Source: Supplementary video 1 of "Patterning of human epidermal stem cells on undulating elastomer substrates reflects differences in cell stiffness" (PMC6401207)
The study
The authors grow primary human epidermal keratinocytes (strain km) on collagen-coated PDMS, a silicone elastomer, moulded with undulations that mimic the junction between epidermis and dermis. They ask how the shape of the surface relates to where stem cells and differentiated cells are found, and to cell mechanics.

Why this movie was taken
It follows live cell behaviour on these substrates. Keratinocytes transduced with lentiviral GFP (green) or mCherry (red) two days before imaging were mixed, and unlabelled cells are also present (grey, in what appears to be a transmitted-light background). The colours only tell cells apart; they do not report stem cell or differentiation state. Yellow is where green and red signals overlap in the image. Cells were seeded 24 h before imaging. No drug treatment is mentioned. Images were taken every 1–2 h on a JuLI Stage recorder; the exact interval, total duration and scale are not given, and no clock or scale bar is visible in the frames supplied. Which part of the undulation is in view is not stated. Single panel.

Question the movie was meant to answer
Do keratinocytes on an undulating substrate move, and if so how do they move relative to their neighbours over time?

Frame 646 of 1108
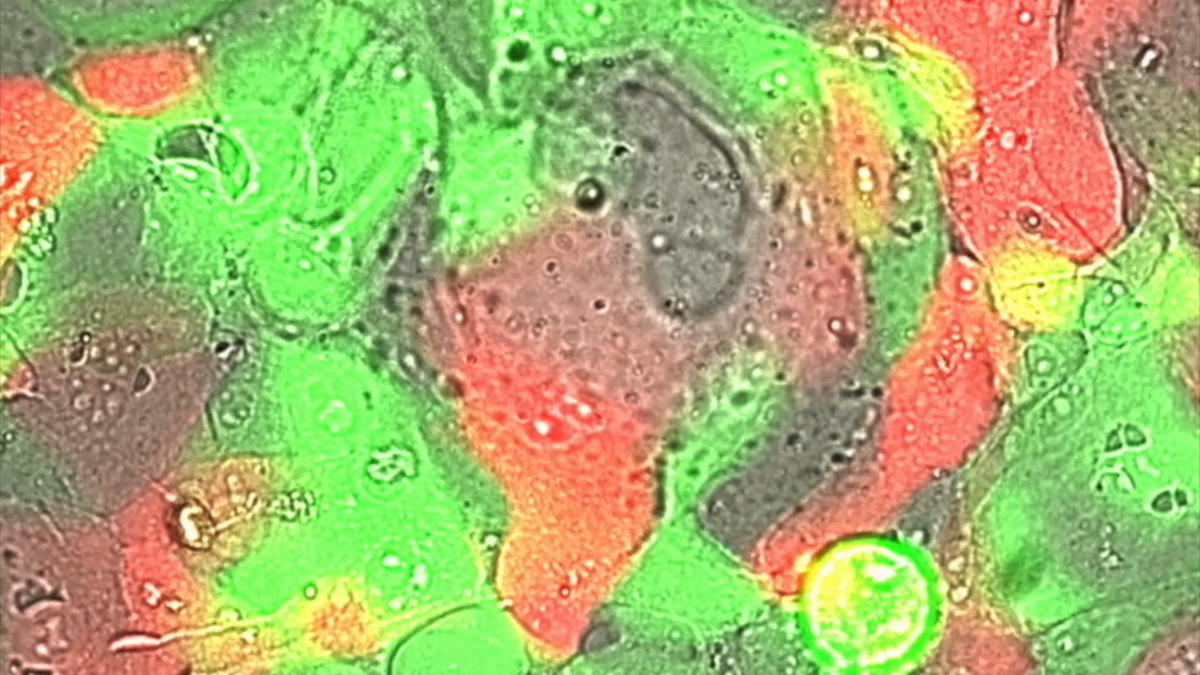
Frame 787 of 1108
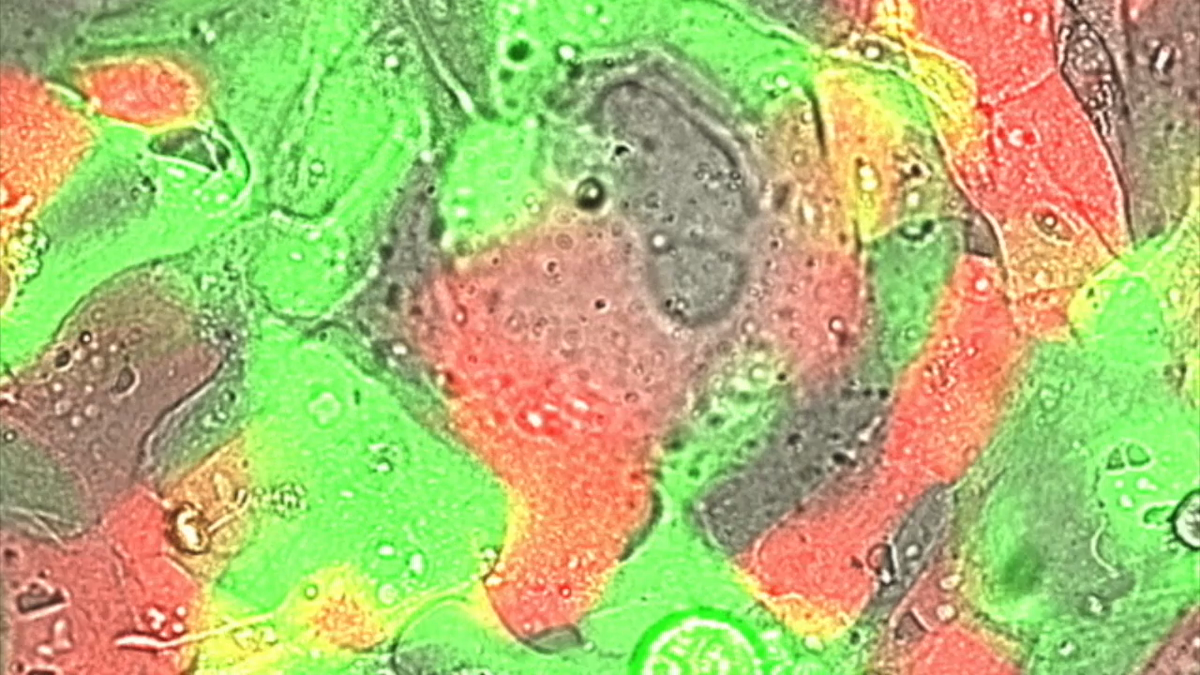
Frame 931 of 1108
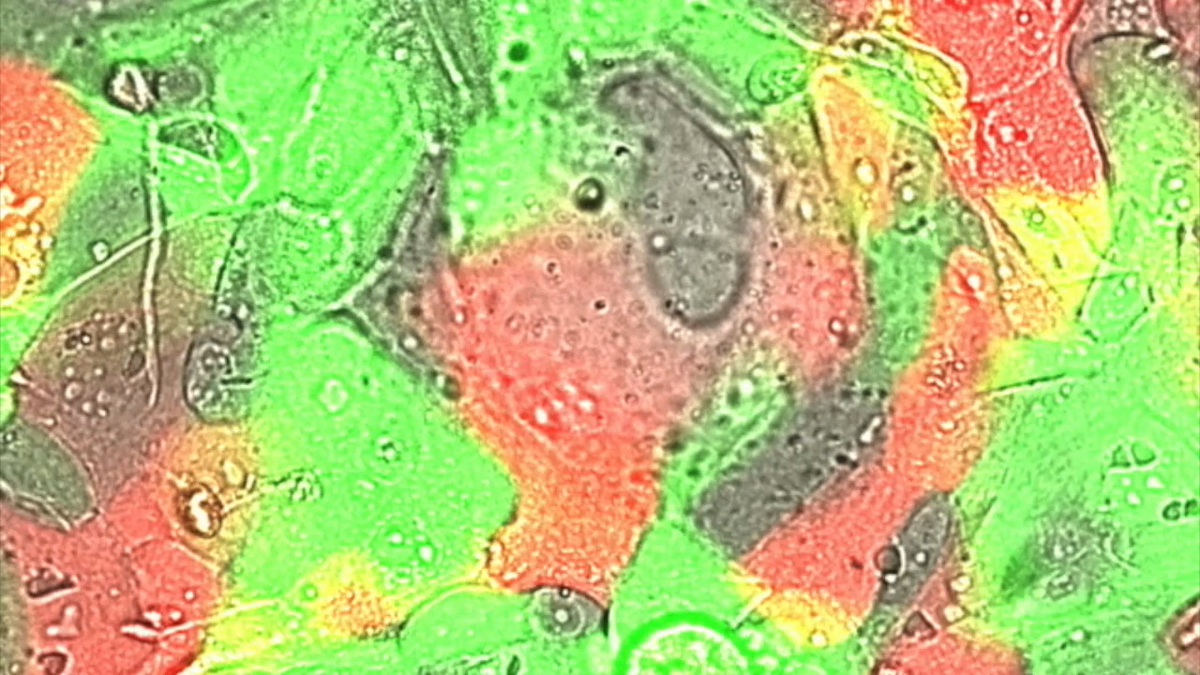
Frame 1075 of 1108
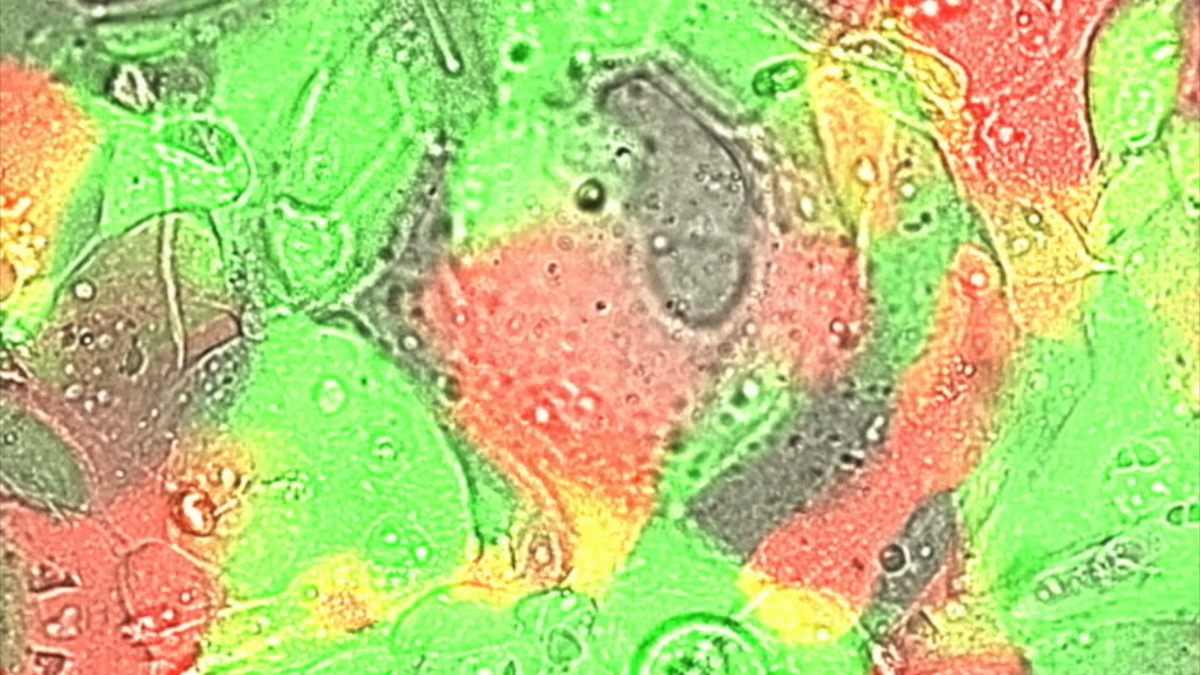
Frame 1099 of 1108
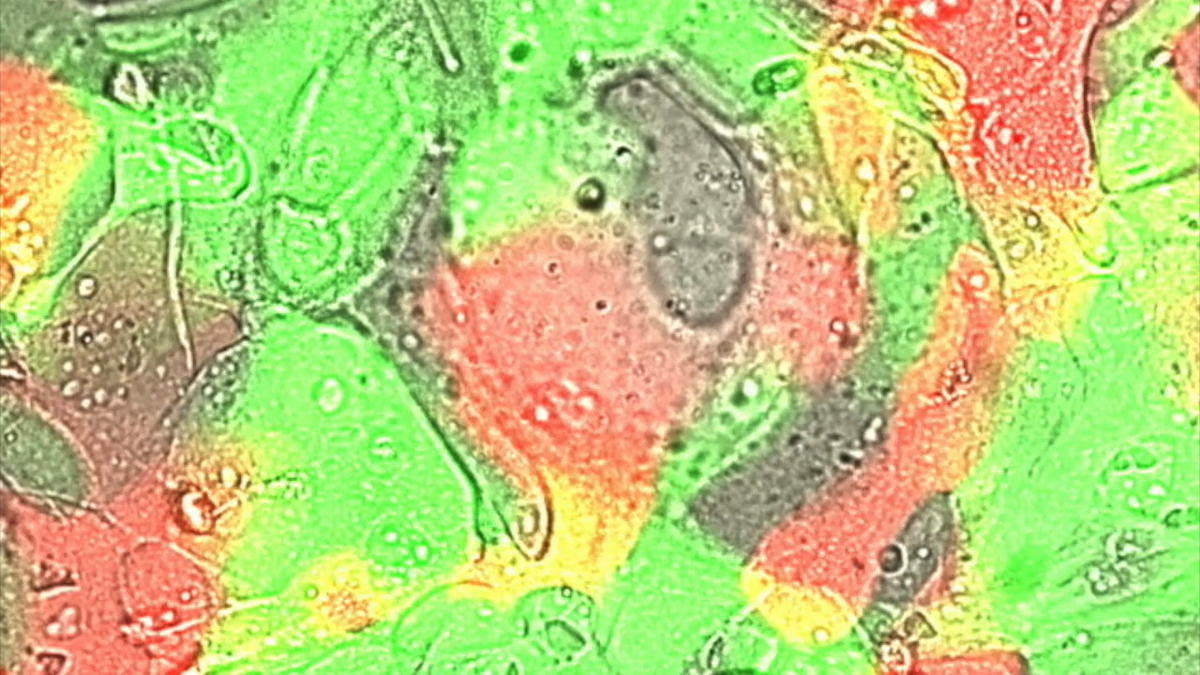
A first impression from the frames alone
Late rearrangement may be mostly border and lamella movement over pinned cell bodies. Seen: a nucleus-like body at the arm's upper tip, a compact body in the lower mCherry domain and the GFP waist all stay nearly in place from about 565 to 1099. Meanwhile GFP overlap, the arm's tail and the mCherry tongue keep changing. Inference: many cells may have stopped translocating but still extend lamellae over and under neighbours. This would qualify the summary, because label change between images mixes border fluctuation with cell displacement. Some compact GFP cells beside the domain do still move, so two behaviours probably coexist.

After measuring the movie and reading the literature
One cell's edge moves around its parked body
In one crowded skin-cell culture, one of three cell bodies followed stayed parked while the edge of its coloured area pushed far out and pulled back once over many hours; in the other two cells, edge and body moved by similar small amounts.

The general claim fails its direct test here: only 1 of 3 cells shows an edge moving clearly more than its body. Tests that would identify the cause (membrane and nuclear markers, depth order, a flat control) cannot be run on these files.

The paper says keratinocyte movement largely ceased at confluence. The first reader proposed that late colour changes are edges moving over parked bodies. The file holds 93 distinct images, so frames 565-1099 are about 45 intervals, or 45-90 hours.

The positive case is the lower mCherry domain. Its granular body, probably a nucleus, travels about 115 px, then stops by about images 20-25, long before frame 565. Later its red lower edge advances at least 87 px while the body ranges 5 px or less, and then withdraws at least 64 px with the body still parked. A separate line profile agrees. As the tongue withdraws, an unlabelled nucleated cell takes its place. That body and tongue are one cell is inferred from continuous red.

Two other cells do not show this. The arm's nucleus drifts about 20 px and its side edges move 15-22 px. The upper-right nucleus ranges about 20 px and its lower edge 25 px. Changing overlap beside them may come from neighbours.

More measurements limit the claim. The positive cell made one excursion; after about image 72 its edge is nearly quiet. Its changed area per image halves, and body and edge positions correlate at 0.79. Across the field, red/green flips fall about ninefold. Thus edges slow too.

Parts of the original observation are artefact. The waist's dark mark is substrate, because differently coloured cells cross it. The arm tail's temporary shortening is a bright round GFP body passing over it. Field texture cannot count parked cells, since 101 of 171 always-still patches match early images. Compact nucleated cells do still move, as the reader said.

The paper reports slowing and sliding. No figure or supplement I opened plots live motion. Stationary endothelial cells with active overlapping lamellipodia are already published. What remains new is a single keratinocyte example on an undulating substrate. Movie 2 is unlabelled, with 12 distinct images, and cannot test repetition.

The practical lesson survives: colour territory alone is not cell displacement. That is shown once, not as the rule for this culture.

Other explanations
1. Whole-cell displacement explains late colour change. For: an unlabelled cell enters and a compact body moves. Against: in the lower domain the body stays while the edge moves at least 87 px. Explains part; about 20% as the main cause in that domain, more plausible elsewhere in the field.

2. Edges and nuclei slow together, with no general decoupling. For: 2 of 3 cells and the field-wide decline. Against: 1 of 3 cells. This is the better account of the field as a whole; about 65%.

3. Fixed bodies are substrate marks. For: true of the waist mark and the ring speck. Against: the three tracked bodies; two travelled 80-115 px before stopping and the third has a nucleus-like outline. Excluded for the lower body and the arm nucleus.

4. Display or a passing object. For: rising green gain and the round GFP body. Against: the tongue edge is also visible in transmitted light and moves both ways. Explains the arm tail, not the tongue.

5. The tongue belongs to a second red cell. For: no membrane marker, and ring-like shapes in the tongue. Against: red is continuous, and the withdrawal reveals an unlabelled rather than a red nucleated cell. About 20%, not testable here.

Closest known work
Nearest opened: PMC4320108 (passages). Confluent endothelial cells are 'typically stationary' yet form and withdraw local lamellipodia with transient overlap of neighbours. Same: parked cell, moving overlapping edge. Differs: endothelium. What is left as new is one example in a human keratinocyte on an undulating elastomer, with a larger and slower excursion in image terms; no scale is given, so size cannot be compared.

PMC8784505 (passages opened): mixed mCherry/EGFP MDCK cells, with overlap changes measured separately from single-cell motility. Differs: migrating sheets.

PMC7283219 (passages opened): jamming and stratification in corneal epithelial sheets. Differs: no border-versus-nucleus separation in the passages read.

PMC6131553 and PMC13127560: abstract openings only; confluent keratinocyte migration and residual fluidity in dense epithelia.

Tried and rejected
Own-edge test on two further cells came out against the general claim. Tests needed but not possible here: nuclear and membrane markers, depth order, flat control, repeat movie. The granule cluster below the arm-tip nucleus could not be tracked (scores 0.21-0.42, 77 px wander). A dark speck pair tracked unstably. Static texture as a count of parked cells was rejected: 101 of 171 always-static patches already match early images. Upper-right overlap was not used as a trend because green gain rises. The lower-edge line profile breaks in the last few images and the upper-right right-edge profile is unreliable late. The waist mark and arm-tail shortening were rejected as cell behaviour.

